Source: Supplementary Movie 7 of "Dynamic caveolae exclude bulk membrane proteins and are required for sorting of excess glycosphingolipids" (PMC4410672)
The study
The authors use genome-edited NIH3T3 mouse cells, in which caveolar coat proteins are fluorescently tagged at their own gene loci, to ask whether caveolae (small plasma membrane invaginations) take part in endocytosis and what they carry.

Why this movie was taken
It compares caveolin-1 with two endocytic labels in a live cell. Caveolin-1-GFP marks caveolin-1 (top left, greyscale). Cholera toxin B subunit, CTB-alexa546, binds the glycosphingolipid GM1 (top right). Transferrin-alexa647 marks classical early endosomes (bottom left). The bottom right panel is a colour overlay; its colour code is not stated. Both labels were given continuously for 15 min (20 min in the main text) before imaging. The caption says the cell also expresses cavin-1-mCherry, but the figure legend mentions only caveolin-1-GFP; no cavin panel is listed. Total internal reflection (TIR) illumination shows only a thin layer next to the coverslip. One frame per second, played at 15x; scale not stated. Red arrows mark structures chosen by the authors.

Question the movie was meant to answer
How do caveolin-1-GFP structures behave over time in the TIR field, and which, if either, of CTB and transferrin do they carry?

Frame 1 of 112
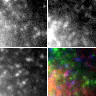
Caveolin-1 is an integral membrane protein that, together with cavins, shapes cholesterol-rich plasma membrane into caveolae, flask-like pits about 60–80 nm across. Known work shows many caveolae to be fairly stable at the surface, while some bud and travel as small vesicles. Because this caveolin-1 is tagged at its own locus, overexpression should not distort that balance. CTB binds GM1 and can enter by several routes; transferrin rides its receptor through clathrin-coated pits into early and recycling endosomes. The test is whether a caveolin-1 structure moves, appears or leaves near the basal membrane, and which label goes with it.

At the start, caveolin-1 sits in faint, crowded puncta over a haze, with a brighter cluster in the dimmer part of the field that has no equally bright transferrin spot. Transferrin is already in discrete puncta, so uptake has probably loaded endosomes near the membrane. CTB forms an intense mass on one side, perhaps internal membrane or dense surface label, plus a smaller spot roughly matching a bright transferrin punctum, plausibly a shared endosome. Weak CTB elsewhere means cargo in caveolin-1 structures cannot yet be judged. One frame cannot separate anchored caveolae from mobile vesicles; co-movement will be the stronger evidence.

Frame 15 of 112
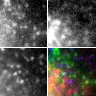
Over these 14 s, the transferrin endosomes rearrange more than the main caveolin-1 puncta. An elongated transferrin structure at the sparse edge separates into a rounder body and a dimmer, stretched one, while another group lower down changes shape repeatedly. This suits tubulating, sorting early endosomes, though two neighbours moving apart would look the same.

Caveolin-1 keeps its paired puncta and the edge cluster nearly in place, the latter with the same dominant punctum throughout, as expected of surface caveolae with limited lateral mobility. Weak CTB sits on that dominant punctum, but a dim transferrin punctum lies almost as close, so the CTB cannot be assigned to the caveolae. No clear caveolin-1 departure is visible.

The small CTB spot holds for about 10 s, then drops within a second to a faint trace, while the transferrin punctum beside it remains, weakening my suggestion of one stable shared endosome. CTB membrane probably moved off or left the thin TIR layer. Another CTB spot appears deeper in the labelled region, on the dimmer limb of a transferrin pair, so it may be a shared endosome. A caveolin-1 punctum now lies against the first transferrin endosome, but proximity in a crowded field does not show shared cargo.

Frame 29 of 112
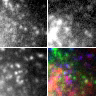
Two CTB-labelled compartments build up near the basal membrane over these 14 s, beside caveolin-1 puncta that barely move. Next to the edge cluster, diffuse CTB resolves into two spots and then a short bar. Its inner end lies close to the brighter caveolin-1 punctum, but by the end a weak transferrin punctum there matches it at least as well, and its outer part extends past without matching caveolin-1. This is more suggestive of a CTB-bearing tubule or endosome touching or passing caveolae than of caveolae filling with CTB.

The deeper CTB spot from the last note shifts slightly and then strengthens, staying over one limb of the transferrin pair as that pair remodels into a hook. This is better evidence for endosomes shared by CTB and transferrin.

The paired caveolin-1 puncta only tilt slightly, as tethered caveolae might. An isolated caveolin-1 punctum in the sparser part of the field holds for about 6 s, then is gone from its place: a possible departure, though I cannot trace its path.

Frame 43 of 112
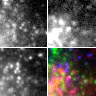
A caveolin-1 structure joins the tethered pair, the clearest hint so far of mobility. The pair looks like two puncta for most of the interval, then a third lies just beside it in the last few seconds. This could be a vesicle arriving near the membrane or a short lateral hop, since no approach path is traceable. A CTB compartment had already strengthened next to that site several seconds earlier, over a faint transferrin punctum that then weakens. CTB and the new caveolin-1 punctum stay offset side by side, arguing for a neighbouring endosome rather than shared cargo.

At the edge cluster, the CTB bar splits, its outer part moves away, and both parts fade to haze while the caveolin-1 puncta and weak transferrin spot remain. This supports my reading of a passing CTB carrier.

Deeper in, the transferrin hook breaks into compact bodies while the CTB spot there brightens and shifts until its centre lies on or very near the pair's inner caveolin-1 punctum, about as close as to the nearest transferrin body. CTB membrane may have moved onto that caveola or docked against it; at this resolution in a crowded field, cargo inside the caveola is unproven. Nearby transferrin endosomes gather into a chain, perhaps clustering or fusing.

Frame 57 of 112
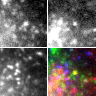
A caveolin-1-rich structure comes to coincide with the CTB compartment beside the paired puncta, the best evidence so far that caveolin-1 and CTB can share a compartment. The order is informative: CTB gradually strengthens over about 10 s while the third caveolin-1 punctum sits close beside it, reaching onto the CTB spot only briefly at 3–4 s. In the final second caveolin-1 then flares on the CTB spot. A ready-mixed carrier dropping into the TIR layer should brighten in both markers together, so caveolin-1 probably joined a waiting CTB endosome, most simply by docking. The original pair is still in place, but the third punctum is no longer separate and may have merged in. Caveolin-1 signal over the whole spot rises by about half in that second, so some of it probably came from out of view. My "neighbouring endosome" reading now needs softening. No matching transferrin punctum is present at the flare, so this compartment need not be a transferrin-loaded early endosome.

The deeper CTB spot halves within about 4 s, but a dimmer CTB spot stays centred on the pair's inner caveolin-1 punctum for several seconds more, farther from the transferrin bodies, before fading to a trace. Some CTB may therefore have been held at that caveola for a while.

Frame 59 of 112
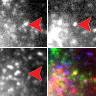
Caveolin-1 and CTB remain together beside the old paired puncta, but their association now looks dynamic. Caveolin-1 falls sharply after 1 s to a dim body stretched toward the pair, then brightens again on the CTB spot by 2 s. CTB thins slightly at the same moment and then rounds up, so both markers may sit on one carrier bobbing in the steep TIR field. CTB's smaller dip could reflect its saturated display or a deeper-reaching excitation wavelength. A caveolin-1 vesicle touching and pulling back from a CTB endosome would look similar.

This weakens my inference that caveolin-1 joined by docking or fusion, because a brightness jump alone does not show arrival.

The authors' arrows mark this structure, and transferrin has no punctum there; the nearest is a faint, elongating endosome clearly offset from it. The compartment therefore carries CTB without detectable transferrin, although whether it has left the plasma membrane is still unproven.

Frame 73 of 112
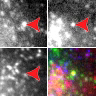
Caveolin-1 and CTB now share the marked structure for a sustained 14 s. Caveolin-1 brightens within about 2 s into a compact body, while CTB stays a tight, little-changed spot. Late in the interval both shift slightly inward together, while the deeper caveolin-1 punctum holds its place. This joint movement supports one carrier, or two firmly attached membranes, and makes the repeated touch-and-release I considered last time less likely. The small step could equally be a slow-diffusing surface caveolar cluster, so it does not prove scission.

In the last 5 s or so caveolin-1 extends below the body toward the old pair, with little CTB there. Probably a neighbouring caveola lies against it, though a connecting neck cannot be excluded.

Faint transferrin drifts in and by the end abuts the underside, but it forms no matching punctum, so it is more likely a passing endosome than shared cargo. Brighter transferrin endosomes keep remodelling into branched chains, and one at the sparse edge becomes two bodies, while the caveolin-1/CTB spot stays compact.

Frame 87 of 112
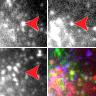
The marked caveolin-1/CTB structure keeps its two markers together while moving slowly, which strengthens the single-carrier reading. Caveolin-1 and CTB shift inward by about the same small amount over 14 s and stay compact, so chance overlap of independent membranes is now less likely. The slow drift fits tethered or confined motion rather than a fast motor-driven run, and could still belong to a surface caveolar cluster.

The caveolin-1 material below it resolves into dimmer puncta, then a short bar, and carries no obvious CTB; neighbouring caveolae probably lie there.

The faint transferrin structure that abutted the carrier ends up clearly offset below it, which supports a passing endosome and argues against shared transferrin. Deeper in, the branched transferrin chain resolves within 5–7 s into rounder bodies, as when endosomal tubules retract or divide.

A CTB spot also separates from the dense CTB mass by about 12 s, without a matching bright caveolin-1 or transferrin punctum, so CTB is not confined to caveolin-1 carriers.

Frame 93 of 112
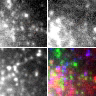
The marked caveolin-1/CTB carrier leaves the basal layer, the clearest sign yet that it could detach from the surface. Caveolin-1 holds for 3 s, dims at 4 s and is mostly gone by 5 s. CTB shrinks and fades over about the same seconds but more gradually, leaving no distinct spot by 6 s. With no sideways track, the carrier probably moved inward out of the TIR field; CTB's brief lag would fit deeper-reaching excitation, though caveolin-1 coming off slightly before the CTB membrane would look similar. Bleaching of both dyes together is unlikely, but a cluster flattening and dispersing in the membrane is not fully excluded. This weakens the stable surface-cluster reading.

The caveolin-1 punctum below stays put without CTB, so it is probably a separate, anchored caveola, making my connecting neck less likely.

About 2 s in, another bright caveolin-1 punctum appears farther up within one frame, without matching CTB or transferrin. It coexists with the marked carrier for at least a second, so it is not that carrier relocated. It probably arrived from deeper in, and shows that CTB loading varies between caveolin-1 structures.

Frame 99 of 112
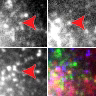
A caveolin-1/CTB structure returns to the basal layer close to where the earlier one was lost, so that loss now looks more like vertical movement than a cluster dispersing in the membrane. For about 2 s the site just above the anchored caveolin-1 punctum has no distinct CTB. CTB is faint at 3 s and a full, compact spot by 4 s, caveolin-1 becomes a clear matching punctum only at 5 s, and it falls by about half at 6 s while CTB barely changes. CTB was last to leave and is now first to return. Deeper CTB excitation would favour that order for a carrier hovering near the edge of the TIR field, but CTB is already at full brightness before caveolin-1 shows, so a CTB compartment that briefly gains and loses caveolin-1 fits at least as well. It may be the same carrier or a second one, since nothing follows it out of view.

Dim caveolin-1 puncta rearrange beside the anchored one just beforehand, a possible local source of that caveolin-1.

Faint transferrin lies nearby but forms no matching punctum. The bright, CTB-poor caveolin-1 punctum above stays fixed, so after its sudden arrival it now behaves as if tethered.

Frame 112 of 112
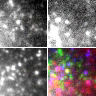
Caveolin-1 leaves and rejoins a CTB compartment that itself stays in the basal layer. CTB remains a compact spot of nearly steady brightness throughout, drifting slightly inward. Caveolin-1 sinks to background within 2 s, shows one single-second flash beside the CTB at 6 s, stays weak until about 9 s, then climbs and is bright on the CTB spot by 12–13 s. A carrier bobbing in the TIR field should dim in both markers, even with deeper CTB excitation, so depth alone explains this poorly. A CTB endosome that loses and regains caveolin-1 vesicles, perhaps by docking and release, fits better. Transferrin forms no matching bright punctum, while the anchored caveolin-1 punctum below stays put.

The bright upper caveolin-1 punctum I called tethered disappears between 4 and 6 s without a visible track, so it was only briefly held and probably left the TIR layer.

A transferrin endosome stretches into a bridge and by 9 s yields a separate round body, as in tubule fission. At the sparse edge, CTB and transferrin reach full brightness together in the first second without matching caveolin-1. CTB therefore also enters transferrin endosomes, whereas this caveolin-1 structure holds CTB without detectable transferrin; scission and its destination remain inferred.

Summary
Caveolin-1 helps shape the plasma membrane into caveolae, which known work shows are mostly stable but sometimes bud. Over 111 s this cell showed both fixed and mobile caveolin-1 structures. Several puncta barely shifted, as expected of tethered caveolae, while transferrin endosomes stretched, split and regrouped throughout. CTB and transferrin signal both rose by about half across the field, probably from continued uptake, so bleaching does not explain the losses.

At about 42 s a CTB compartment lay beside a third caveolin-1 punctum next to the pair. At 56 s caveolin-1 flared on it, dipped at 57 s and was bright again at 58 s, when the arrows first marked it. Both markers then stayed together and drifted slightly inward until about 89 s, and faded almost together by 92 s without a sideways track, probably as the carrier moved out of the TIR layer. CTB reappeared nearby at 95–96 s and then stayed. Caveolin-1 matched it at 97 s, fell to background by about 100 s, flashed once, and was bright on it again at 110–111 s. It is plausibly the same structure, but it was out of view between sightings. CTB also entered transferrin endosomes, so caveolin-1 carriers were only one of its destinations.

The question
Partly answered. Caveolin-1 structures ranged from anchored puncta to ones that drifted, vanished and appeared in the TIR field. The marked mobile structure carried CTB without detectable matching transferrin (clearest in frame 59, sustained in 59–87, though a faint transferrin structure touched its underside around frames 67–73). Shared drift and joint loss (frames 59–93) support a small carrier, distinct from classical transferrin-loaded early endosomes, moving near the membrane. Frames 99–110 show that the CTB compartment can also remain while caveolin-1 is absent, so the two are not permanently one unit. Other caveolin-1 puncta lacked distinct CTB (frame 93), so carriage is not universal. Scission, continuity of identity and destination are not shown, and one main example gives no frequency. In HeLa cells, added GM1 and a related glycosphingolipid shortened caveolar stays at the surface, yet losing caveolae changed the trafficking of the labelled lipids little (PMC7239661), so this one carrier does not show how much CTB travels this way.

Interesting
CTB outlasted caveolin-1 at about 91 s, returned first, and then stayed nearly steady for about 10 s while caveolin-1 was mostly missing. Deeper CTB excitation may contribute: in a companion movie, an arriving caveolin-1/cavin-1 carrier also shows its longer-wavelength label more strongly at first. It explains the steady CTB poorly, so a CTB endosome losing and regaining caveolin-1 is at least as likely. Confidence in the order is good, in the cause low to moderate. Imaging with matched penetration depths, or swapping fluorophores, would separate these.

The bright caveolin-1 punctum that appeared at about 88 s and vanished at 103–104 s had no matching CTB. It may have budded before labelling, or carry little GM1. I am fairly sure of the CTB difference, unsure of the cause. Pulse-chase CTB with a surface-quench or acid-wash test would show whether such puncta are internal; CTB can cross-link GM1, so a monovalent probe is a useful control.

Transferrin bodies lined up toward the sparse edge by 92 s and appeared as separate bodies by 111 s. They may share a microtubule track or come from a dividing tubule. The alignment is clear, the mechanism a guess. Tubulin co-imaging, nocodazole and a sorting-nexin marker would test this.

